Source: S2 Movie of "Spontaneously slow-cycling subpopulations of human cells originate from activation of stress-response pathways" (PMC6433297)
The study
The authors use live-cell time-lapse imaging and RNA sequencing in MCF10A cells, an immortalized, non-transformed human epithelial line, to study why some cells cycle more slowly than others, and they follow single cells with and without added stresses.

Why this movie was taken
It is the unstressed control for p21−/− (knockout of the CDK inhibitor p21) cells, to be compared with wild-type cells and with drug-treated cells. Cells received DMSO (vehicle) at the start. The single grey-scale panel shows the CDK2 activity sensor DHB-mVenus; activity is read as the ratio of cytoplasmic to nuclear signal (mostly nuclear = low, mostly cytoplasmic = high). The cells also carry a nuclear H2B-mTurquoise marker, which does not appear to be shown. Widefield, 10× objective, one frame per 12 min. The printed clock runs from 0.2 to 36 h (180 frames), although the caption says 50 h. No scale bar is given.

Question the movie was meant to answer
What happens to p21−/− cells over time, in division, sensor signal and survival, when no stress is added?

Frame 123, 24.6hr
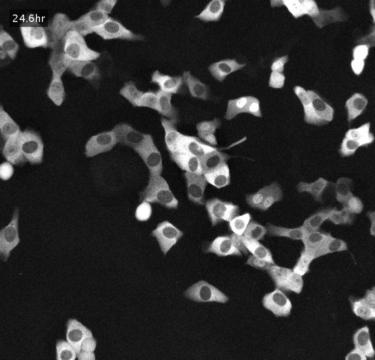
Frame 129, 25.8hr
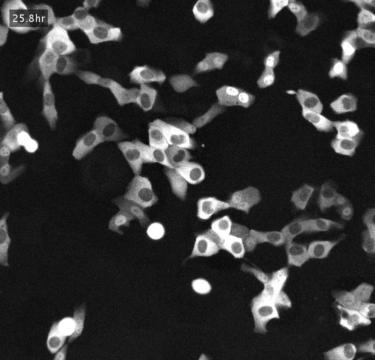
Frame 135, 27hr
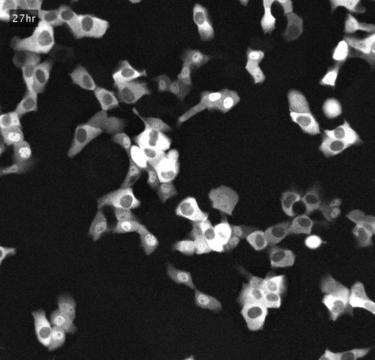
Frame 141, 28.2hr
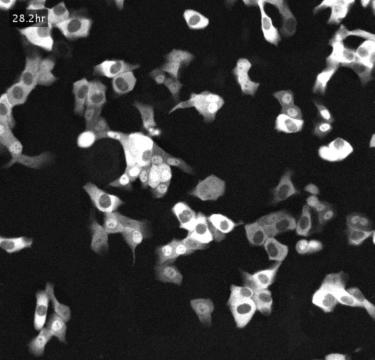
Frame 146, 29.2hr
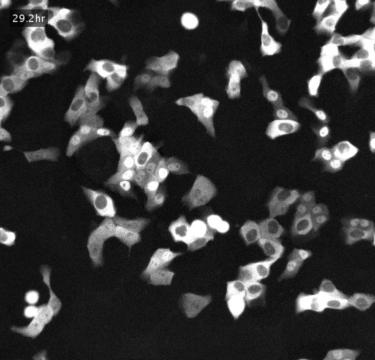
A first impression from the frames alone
A probable binucleate p21-null cell stays CDK2-low for hours, then switches both nuclei to exclusion together. Seen: two very bright nuclei at 25.6-28.2 h fade together and are nearly even around 30-33 h. Two dark nuclei share one outline at 34.6-36 h. Established: failed cytokinesis can induce p21 through the PIDDosome (PMC5287111), though other work found no such checkpoint (PMC554097). Inference: without p21 the cell is delayed rather than arrested. The two nuclei change in step, as expected if shared cytoplasm sets CDK2 activity. Both the release and the long delay without p21 deserve a test.

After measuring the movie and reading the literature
A two-nucleus p21-null cell pauses, then restarts CDK2
In one unstressed p21-lacking cell, division appears to fail and leave two nuclei in one body, whose CDK2 sensor stays low or intermediate for about eight hours and then switches in both; but one-nucleus cells in the same movie can stay low as long, so the two nuclei are not shown to be the reason.

The test that matters most went against the first reader's inference. If failed division causes the pause, one-nucleus p21-null cells should be quicker. Yet both daughters of one ordinary division stay at 0.21-0.39 for 8.4 h, to the end of the movie; of a second pair, one stays low for about 6 h and one is mixed at 0.33-0.67. A long low phase therefore needs neither p21 nor two nuclei.

The observation itself holds for one cell. A cell with a single dark nucleus (CDK2 high) rounds up, forms a dumb-bell at frame 119 (23.8 h), and one frame later is a single body; two bright nuclei then appear within one outline and stay there for the remaining 12 h. The signal between them shows no dip below nearby cytoplasm early on, and later is brighter than either nucleus. Without a membrane label this is strong but indirect evidence of furrow regression; an ordinary sister pair also looked like one cell for a while.

The cytoplasm-to-nucleus ratio is near 0.5 in both nuclei for the first 3-4 h, about 1.0 in both at 8.6 h, and 1.59 and 1.31 at frame 172. Display clipping makes values before about frame 156 upper limits. Some of the rise from frame 136 comes from a third cell sliding across; it has left by the end, when both nuclei are plainly dark. The switch is near-joint: one nucleus leads by a few frames and the other returns to 1.04 in the last frame.

By eye, five other divisions become even within roughly 2.4-4 h, so this cell is late relative to them, but one at frame 95 is dark only by about 8 h. In the wild-type control one large cell with a bilobed or double nucleus stays at 0.20-0.38 for 25 h. That fits a p21-dependent arrest, but its origin is unseen and it is one cell.

The paper says p21 loss eliminates the CDK2-low group, but Fig 4B,C shows a few late-rising p21-/- traces. Keyword searches of its text found nothing on binucleate cells. Elsewhere p21 is the main brake after failed cytokinesis, binucleate fibroblasts can proceed normally, and newborn tetraploids have only a slightly longer G1. Restarting without p21 is therefore expected. What remains is one well-resolved example, with cause, shared cytoplasm and S-phase entry untested.

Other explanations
1. Two adherent sisters with correlated timing, 0.15. For: one ordinary pair (division at 69) also looks like one outline near 79-83 before parting at 87-93; A and B are not perfectly in step. Against: 12 h without parting, no seam, shared tail.
2. Third-cell overlap makes the sensor change, 0.05 for the whole effect. For: ring signal rises when the cell arrives at 136-142. Against: both nuclei are darker than nearby cytoplasm at 174-180, after it has moved off.
3. Display clipping, 0.03 for the whole effect. It hides the depth and exact start of the low phase; it cannot invert the nuclei, which are almost unclipped from 172 (0-4% of pixels).
4. Slow CDK2 rise in some late p21-null cells regardless of nuclear number (p27, crowding or medium, all untested), about 0.6 as cause of the delay. For: the mononucleate low cells above (2 clear of 4 measured).
5. PIDDosome-p53 braking without p21, 0.1. Untested; PMC5287111 makes p21 the main effector, which is against it.

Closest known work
Nearest: PMC5287111 (opened): cytokinesis failure activates PIDDosome, p53 and p21; p21 knockdown allows excess polyploidisation. Same: failed division without p21 does not stop cycling. Differs: induced failure, A549 populations, no CDK2 timing.
PMC554097 (opened): binucleate human fibroblasts enter S phase much like mononucleate controls once cytochalasin toxicity is avoided. Differs: fixed BrdU, p21 present.
PMC8986533 (opened): RPE-1 newborn tetraploids have only a slightly longer G1, against a large intrinsic delay.
PMC6433297 (source, opened): a few CDK2emerge p21-/- traces.
PMC7655102 (search hit only, not opened): cytoplasm sharing in Drosophila, no bearing on timing.
Left as new: one spontaneous MCF10A p21-null example with two-nucleus sensor timing.

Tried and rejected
The automatic anaphase detector gave many false pairs late in the movie; used only to pick divisions for viewing. The first ratio run failed on RGB frames and was repeated. Early 'fading' of the nuclei was rejected: clipping plus overlap. The wild-type comparison is suggestive only: 1 cell, already low when it enters. Not run: unbiased ratios for the ordinary divisions, a full count of binucleate cells by genotype, and EdU, membrane or p27 tests, which the files cannot give. Seven literature searches returned no CDK2-sensor study of binucleate p21-null cells; they cover open titles and abstracts only.

